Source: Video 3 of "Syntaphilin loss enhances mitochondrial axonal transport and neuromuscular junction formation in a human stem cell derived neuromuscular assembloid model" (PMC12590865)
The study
The authors build a human neuromuscular assembloid by fusing spinal cord organoids, made from human embryonic stem cells (RC17), with spheroids of human primary skeletal muscle cells. They use it to study nerve-muscle junctions, and later to test what the mitochondrial anchor protein syntaphilin does in the spinal cord part.

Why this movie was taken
It is part of the basic description of the wild-type assembloid, one of three calcium movies of this kind. The green signal is taken to be a calcium sensor in muscle fibres, brighter when calcium rises; the paper does not describe the sensor in its methods, but its acknowledgements name a GCaMP6 plasmid with the MHCK7 (muscle) promoter. Single panel, 98 by 84 pixels, 352 frames. No stimulus or drug is mentioned for this movie. Assembloid age, frame interval, duration and scale are not given, and there is no printed clock or scale bar in the frames shown.

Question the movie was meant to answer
Does calcium in the muscle fibres of an unstimulated wild-type assembloid change over time, and if so, where and in what pattern?

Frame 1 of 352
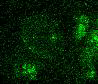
This is the muscle side of a human neuromuscular assembloid, in which skeletal muscle fibres lie fused to a spinal cord organoid whose motor neurons can grow into them. In mature neuromuscular tissue, acetylcholine from a motor terminal depolarises the fibre, and the voltage sensor in its membrane opens ryanodine receptors. The sarcoplasmic reticulum then releases calcium, which drives contraction until SERCA pumps it back. Cultured human myotubes can also release calcium without any nerve, so unstimulated activity here would not by itself prove synaptic drive. The sensor, probably GCaMP6 under the muscle promoter MHCK7, would brighten as cytosolic calcium rises, and the movie asks whether, where and in what pattern that happens at rest.

At the start, a few muscle regions already stand out: an elongated patch and a brighter neighbour on one side of the field, a smaller spot further along that side, and a separate cluster across the tissue. Much weaker signal lies between them. The elongated patch could be part of a fibre, but single fibres and their striations are not resolved. One frame cannot separate high calcium from more sensor, thicker muscle or better focus, so these patches mark where sensor-bearing muscle probably lies, not yet which fibres are active.

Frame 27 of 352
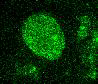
A muscle cell that looked almost silent is producing calcium rises without any stimulus, three of them by frame 27. In the dim area between the bright patches, a sharply bounded oval lights up, while its neighbours show no matching rise. The signal stops at the oval's border, so calcium is probably confined within one membrane, perhaps a rounded myotube or a fibre seen in cross-section.

At frame 10 only a crescent along one margin is lit; at frame 11 the whole oval glows more weakly, and by frame 12 it is near rest. The crescent is therefore a rise caught on its way to filling the cell, not a release that failed to spread. Its direction is less secure: in a companion movie, other muscle cells also start on that side of the image, so line-by-line image capture may set it. Whole-cell rises follow at frame 21 and, stronger, at 27. Ryanodine receptors, opened by depolarisation or by calcium itself, probably supply the calcium; motor nerve input is possible but untested. The dim cell clearly carries the sensor, so its calcium at rest was low.

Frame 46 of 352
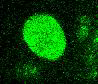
The muscle cell is firing repeatedly: after the rise at frame 27 it releases calcium again at 29, 36, 43 and 46, each time across the whole oval. It is almost dark at frame 28 between the first two, so releases two frames apart are separate events. The rises at 29 and 46 are the strongest, near the limit of the display, and each has lost about nine tenths of its signal one frame later. SERCA uptake into the sarcoplasmic reticulum probably does most of this clearing, and the store can supply another release almost at once.

Counting from frame 10, the gaps are 11, 6, 2, 7, 7 and 3 frames, so firing is frequent but uneven. Repeated depolarisation is a likely trigger, from the muscle's own membrane or from motor input. Because the signal falls so far within one frame, differences in brightness may reflect when each release was caught as much as how much calcium came out.

The neighbours show no matching rise. A small spot inside the oval persists between events, probably trapped sensor or autofluorescence rather than a release site.

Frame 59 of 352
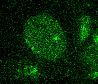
The muscle cell keeps firing and clearing each release within about a frame. The signal from frame 46 is mostly gone by 47; the oval lights up strongly at 53, is near rest by 55, and lights again at 58, leaving the weaker whole-cell glow at 59. The gaps of seven and five frames resemble those before, so the run continues without slowing, probably through repeated depolarisation.

Frame 58 catches the rise in progress. One end of the oval is brightest, which line-by-line capture of the image could produce by itself. Across the middle of the cell, however, both side margins are clearly brighter than the interior at the same level, and by frame 59 this difference has nearly gone. Capture order cannot explain that. Calcium probably rises first beneath the surface membrane and reaches the interior slightly later, as expected if depolarisation acts at the surface and the inward T-tubules are sparse. In mice the transverse tubule network is completed only after birth [PMC13537240].

The neighbours do not brighten in step. Two small spots persist while the cell is dark, and no contraction is resolved.

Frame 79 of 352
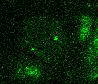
The muscle cell has fallen quiet after its run of transients. The glow of frame 59 is nearly gone at 60, and the oval then stays near baseline in every frame to 79, with no brief release. This pause of about 20 frames is much longer than any gap in the run, where releases came 2 to 11 frames apart.

A pause could follow if the trigger stopped, whether motor input or the fibre's own depolarisation, or if the stores were spent. Spent stores are the weaker explanation: the run showed no steady decline, strong releases at 53 and 58 came near its end, and earlier the cell could release again within two or three frames. Low resting calcium shows that clearance still works.

The two small spots persist through the quiet, which further supports trapped sensor or autofluorescence over release sites. The neighbouring muscle regions show no transient.

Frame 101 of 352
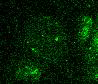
The muscle cell breaks its pause with two whole-cell calcium rises, at frames 80 and 87, so its trigger and store were both intact. At frame 80 the oval lights out to its border at nearly half the strongest level seen so far; at 87 it reaches about a quarter. Each signal is almost gone one frame later, again consistent with rapid SERCA uptake.

The gap of seven frames is one the cell also used in its first run. The pair therefore looks like the same trigger returning briefly, after a silence of about 20 frames, rather than a new kind of event. Motor input arriving in episodes would fit, and so would a membrane that drifts in and out of its firing range; neither is tested here. The lower brightness need not mean less release, because the signal falls so fast that a frame can easily miss the peak.

After 88 the cell is quiet again to frame 101. The neighbouring muscle regions only flicker within noise and show no calcium transient.

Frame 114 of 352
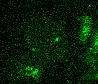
The muscle cell makes one strong calcium release, at frame 102, about 15 frames after its last. The whole oval is lit almost as brightly as in the strongest events of the first run, so the store is well filled and the release machinery fully able to respond. By frame 103 only a faint glow remains out to the border, and the cell is at rest from about 105 to 114, as expected from fast SERCA uptake with perhaps some lag in the sensor.

The slower firing since the first run is therefore not explained by a failing store. A trigger that acts less often, from motor input or from the cell's own membrane, fits better.

The neighbouring muscle regions show no matching rise, so this event too stays within one cell.

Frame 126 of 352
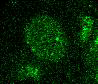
The muscle cell is firing at a slower pace, with strong releases at frames 115 and 125 after the one at 102. At 115 the oval is lit out to its border nearly as brightly as in the strongest events, and at 116 most of the signal is gone. Frame 125 catches the next rise in progress, and the glow at 126 is its falling phase, now even across the cell.

At 125 both side margins are much brighter than the interior at the same level, and at 115 the margin still leads slightly. This repeats the pattern of frame 58 and strengthens the idea that calcium rises first beneath the surface membrane, then inside. One end is again brightest, but that could still come from line-by-line image capture.

The gaps, 13 and 10 frames, are longer than most in the first run. Since full-sized releases still occur, the pace probably reflects how often the cell is triggered, by its own membrane or by motor input, more than how fast SERCA reloads the store.

Neighbouring muscle does not brighten in step.

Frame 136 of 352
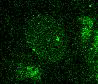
The muscle cell clears the release of frame 125 and fires again ten frames later, at 135, so the slower pace continues. Only a trace of signal is left at 127, and the cell is at rest through 134. At 135 the whole oval lights evenly to about a third of the strongest level, and the faint glow at 136 is the tail of that release.

Releases at 102, 115, 125 and 135 are 13, 10 and 10 frames apart, which begins to look like a fairly steady rhythm. A membrane that recharges slowly toward threshold could produce it, and so could rhythmic motor input. GCaMP6 sensors let go of calcium with a lag, so the calcium itself probably fell at least as fast as the signal; SERCA uptake, with cytosolic buffers perhaps helping, would account for that.

The two persistent spots stay bright as the surrounding calcium falls, so their signal does not depend on the transient. The neighbouring muscle regions show no matching change.

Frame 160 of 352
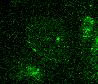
The muscle cell releases calcium once more, about 14 frames after the rise at 135, and then rests. At frame 149 only the margin at one end is lit; at 150 the whole oval glows evenly, and from about 152 to 160 the cell is at rest. The slow pace therefore continues.

Four releases have now been caught partway through their rise, at frames 10, 58, 125 and 149. One frame later each left a similar whole-cell signal, about 16 to 21 per cent of the strongest level. Releases caught at the same stage thus look alike, which suggests each is much the same size. Because the signal drops to about a tenth per frame, most of the spread in brightness seen so far could come from when each release was caught. An all-or-none trigger such as a muscle action potential would fit.

Spinal networks in culture can fire in bursts [PMC7198714], but cultured myotubes can also depolarise by themselves, and this movie does not distinguish them. The neighbouring muscle regions show no transient.

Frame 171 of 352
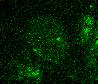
The muscle cell fires twice more, at frames 161 and 170, keeping its slow pace. At 161 the whole oval reaches one of the brightest levels of the movie, and at 162 only about a tenth of that remains. The release at 170 lights the oval to nearly half that level, and the faint glow at 171 is its tail.

Since frame 102 the releases have come 13, 10, 10, 14, 12 and 9 frames apart. That is a fairly steady rhythm, unlike the uneven early run. A membrane that repeatedly drifts up to threshold could set it, as could a rhythmic motor drive. The store keeps up easily: a full-sized signal still appears after so many releases, and the cell returns to the same low level each time.

At 161 the margins are somewhat brighter than the interior, as in the rises caught earlier, while the tail at 162 is even. Neighbouring muscle shows no matching transient, so both rises stay within one cell.

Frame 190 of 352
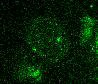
The muscle cell releases calcium at frame 184 and again only five frames later, at 189. At 184 the oval is weakly but evenly lit out to its border and is dark at 185; at 189 it is more than twice as bright, and the faint glow at 190 is that second release fading.

The rise at 184 continues the fairly steady pace of the spell that began at frame 102, about 14 frames after 170. The rise at 189 breaks it, so the trigger can also act in quick succession, through motor input or repetitive firing of the membrane. The weak signal at 184 does not show a small release, because a release caught late in its fall would look the same.

With the cell lit, one of the two persistent spots proves to lie at its border, so it may belong to adjoining material rather than to this cell's cytoplasm. Neighbouring muscle again shows no matching rise.

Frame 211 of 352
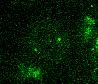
The muscle cell is resting: after the glow of frame 189's release fades at 191, no calcium rise appears in any frame to 211. This silence of about 20 frames ends the fairly steady spell and matches the pause after the first run. The cell has therefore now fallen quiet twice for a similar time.

The first pause ended with the cell firing again, so this one does not show that the trigger has been lost. An intermittent motor drive, or a membrane that sometimes settles below threshold, would both fit. Spent stores remain unlikely, because the last release was brighter than the one just five frames before it.

Resting calcium stays low throughout, so clearance still works. The elongated neighbouring muscle region and the cluster across the tissue show no transient, and their brightness still cannot tell high resting calcium from abundant sensor.

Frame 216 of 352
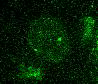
The muscle cell ends its silence with two calcium releases in quick succession. It is dark at frame 211, lit out to its border at 212, almost back to rest at 213 and 214, brighter at 215 and nearly dark again at 216. Each strong signal occupies one frame and leaves only a faint cell-wide residue.

A second rise so soon, and at least as bright, shows that the first did not exhaust the releasable store. It may look stronger only because its frame fell nearer the peak. The cell has paired its releases before, for example at 27 and 29 and at 43 and 46. Two closely spaced triggers could come from motor input or from repetitive firing of the membrane.

Neighbouring muscle does not brighten with either rise. The cell's outline has almost the same size at both, so no contraction is resolved in this view.

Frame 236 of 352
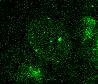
The muscle cell rests after its pair of releases and then fires once more, at frame 230, about 15 frames after the last. The faint glow of 216 is gone within a few frames and the cell stays dark through 229. At 230 a crescent along one end is lit; at 231 the whole oval glows evenly, and by 232 most of it has cleared.

This is another release caught partway, like those at 10, 58, 125 and 149. Again the side margins of the lit part are about twice as bright as the interior beside them, and the difference is gone a frame later, which supports calcium rising beneath the surface membrane before it reaches the interior. The signal at 231 also matches the level left one frame after those earlier rises, so release size has probably changed little since the start.

The bright end again faces the same way, but image capture order could account for that. The neighbouring muscle regions show no transient.

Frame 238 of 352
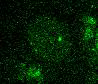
The muscle cell has fired another whole-cell calcium transient, seven frames after the one at 230. It is near rest at frame 236, lit out to its border at 237 and nearly dark again at 238, with only a faint glow filling the oval. Most of the signal is lost within one frame, as in the earlier releases: SERCA probably takes back the calcium quickly, and leftover calcium or sensor lag accounts for the glow.

At 237 the oval is lit almost evenly, without the clear lead of the margins seen in rises caught partway. That fits a release caught after calcium had already spread through the cell, and makes its moderate brightness more likely a late sample than a small release.

The neighbouring muscle regions do not brighten with it.

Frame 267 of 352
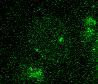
The muscle cell has entered its longest rest so far: after the faint glow of frame 238 fades, no calcium rise appears in any frame to 267. Its longest earlier gap was about 23 frames. The trigger is therefore acting less often, although the earlier pauses all ended with renewed firing.

The released calcium has been cleared without leaving a raised baseline. SERCA uptake, perhaps helped by calcium export across the cell membrane, is keeping pace with the repeated releases; a cell accumulating calcium should stay brighter between events. Its resting signal is in fact slightly lower than at the start, which bleaching or a small change of focus could explain.

The spots, the cell and the neighbouring regions have all moved slowly in the same direction since the beginning, so the tissue is drifting rather than this cell shortening. The elongated neighbour has also faded gradually, but no region shows a transient.

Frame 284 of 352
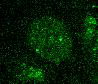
The muscle cell resumes firing with three calcium releases, at frames 268, 277 and 283, so its trigger and store still work late in the recording. The release at 268 ends a gap of about 31 frames. At 277 the oval is strongly lit, and the glow at 278 is its tail; at 283 it reaches the brightest level of the movie, and frame 284 shows that release fading.

The brightest signal comes only six frames after another strong one, so the store refills fast enough, or releases only part of its content each time. The gaps of nine and six frames are close to those of the first run, as if the cell has entered another active spell.

Frame 277 catches the end of a rise: the margins are about half again as bright as the interior at the same level, and at 278 the cell is even. This again fits release beneath the surface membrane first.

The cell's outline keeps the same size at each rise, so no contraction is resolved, and the neighbouring muscle regions do not brighten.

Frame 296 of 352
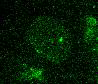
The muscle cell clears the strong release of frame 283 and fires once more, at 295. Only a slight glow is left at 285, and the cell is at rest through 294. At 295 the whole oval lights to more than a third of the strongest level, and the faint outline at 296 is the tail of that release.

The active spell that began at 268 therefore holds four releases, 9, 6 and 12 frames apart. Clearance is as fast as before, with about nine tenths of the signal lost in one frame, so SERCA uptake shows no sign of slowing after repeated release. The lower brightness at 295 may again mean only that its frame missed the peak.

The bright spot inside the oval persists as the surrounding calcium falls, while a fainter one beside it stays local. The neighbouring muscle regions show no transient of their own.

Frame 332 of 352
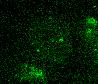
The muscle cell now has its longest silence of the recording: after the faint glow of frame 296, no calcium rise appears in any frame to 332, a rest of about 36 frames. The slow decline in firing since the first run continues, with pauses of roughly 20, 20, 30 and now 36 frames between active spells.

The trigger may be tiring, as motor activity or the membrane's excitability runs down, or imaging itself may be stressing the tissue; the movie does not say which. Failing stores are unlikely, because the last spell held the brightest release. Cytosolic calcium stays low, so SERCA uptake and calcium export are still matching any leak.

The elongated neighbouring region has become gradually dimmer as the tissue drifts, while the cluster across the tissue has kept its brightness. Neither shows a transient. They may lack an effective trigger, or hold calcium or sensor in a state that hides small rises; brightness alone cannot tell these apart.

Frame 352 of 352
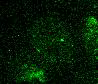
The muscle cell ends its longest silence with one more strong calcium release, at frame 333, and then rests to the end. The whole oval lights to about nine tenths of the strongest level, so a gap of 38 frames has not weakened the trigger's effect or the store. Only a faint glow remains at 334, and from about 337 to 352 the cell stays at a low, steady baseline. SERCA uptake and calcium export have therefore probably kept up throughout.

Across the movie, calcium changes without a stimulus, clearly in this one cell: 29 brief, cell-wide transients, frequent at first and sparser later, sometimes paired. The sarcoplasmic reticulum is probably the source, and depolarisation that begins at the surface membrane the likely trigger. Deciding between motor input and the muscle's own excitability would need, for example, a block of acetylcholine receptors during calcium imaging. The neighbouring muscle regions show no transient to the end, so no activity shared across the field was seen.

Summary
In muscle, membrane depolarisation normally opens ryanodine receptors; the sarcoplasmic reticulum releases calcium, and SERCA pumps it back. Here one large, sharply bounded oval, probably a rounded myotube or a fibre in cross-section, brightens 29 times without a stimulus. Releases begin at frames 10, 21, 27, 29, 36, 43, 46, 53, 58, 80, 87, 102, 115, 125, 135, 149, 161, 170, 184, 189, 212, 215, 230, 237, 268, 277, 283, 295 and 333. Each fills the cell, loses about nine tenths of its signal per frame, and returns to a low baseline. Rapid release and SERCA uptake probably explain this, though neither was tested. In the rises caught partway, the cell's margins brighten before its interior. Firing is dense at first, with nine releases in 60 frames, and sparser later. The neighbouring muscle regions show no transient. All structures drift slowly together, and the cell's lit outline keeps its size, so no twitch is resolved.

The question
Calcium does change over time in unstimulated muscle, if the signal is the muscle sensor. The change is confined to one oval and fills it to its border. It comes as brief transients 2 to 38 frames apart, about 9 or 10 typically, in active spells separated by pauses of roughly 20 to 36 frames. From frame 102 to 184 the pace is fairly steady, at 9 to 14 frames; elsewhere it is uneven. The neighbours show no rise above their flicker, but one lies at the field edge and drifts partly out, so its silence is less certain. The elongated one also fades slowly.

Without a frame interval or scale, the rate, duration, speed and cell size remain unknown, and the movie cannot identify the trigger. Spontaneous calcium transients occur in nerve-free engineered human muscle carrying the same type of sensor [PMC4337710]. On the other side, a companion movie of this study is titled as showing spontaneous contraction stopped by curare, which favours motor input in such assembloids but was not tested on this cell.

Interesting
First, calcium probably rises beneath the surface membrane before it reaches the interior. At frames 58, 125, 230 and 277 the side margins are about 1.3 to 1.9 times as bright as the interior beside them, and this nearly vanishes one frame later. Sparse T-tubules in an immature fibre could cause it. I am fairly confident of the pattern, less of the cause. A membrane dye to show the tubules, with fast imaging, would test it. One end also lights first each time, but other cells in a companion movie start on the same side of the image, so line-by-line capture probably explains that.

Second, the releases may all be much the same size. The six caught partway, at 10, 58, 125, 149, 230 and 277, leave nearly equal signals one frame later, while the brightness of the others could depend on when each was sampled. This would fit an all-or-none action potential. Confidence is moderate, since the strongest signals reach the display limit. Faster recording would settle it.

Third, the cell fires in spells that become sparser, with close pairs (27 and 29, 43 and 46, 212 and 215). Store exhaustion is unlikely, because the brightest release comes at 283, six frames after another strong one. Tubocurarine during calcium imaging, while recording motor neuron calcium, would separate motor input from the muscle's own excitability.

Fourth, the bright neighbours never fire visibly, while the dim oval does. They may lack innervation or excitability, hold high calcium, or simply carry more sensor. Acetylcholine, then potassium chloride and caffeine, would test receptors, excitability and stores in turn; a calcium-insensitive reference protein would control for sensor amount.

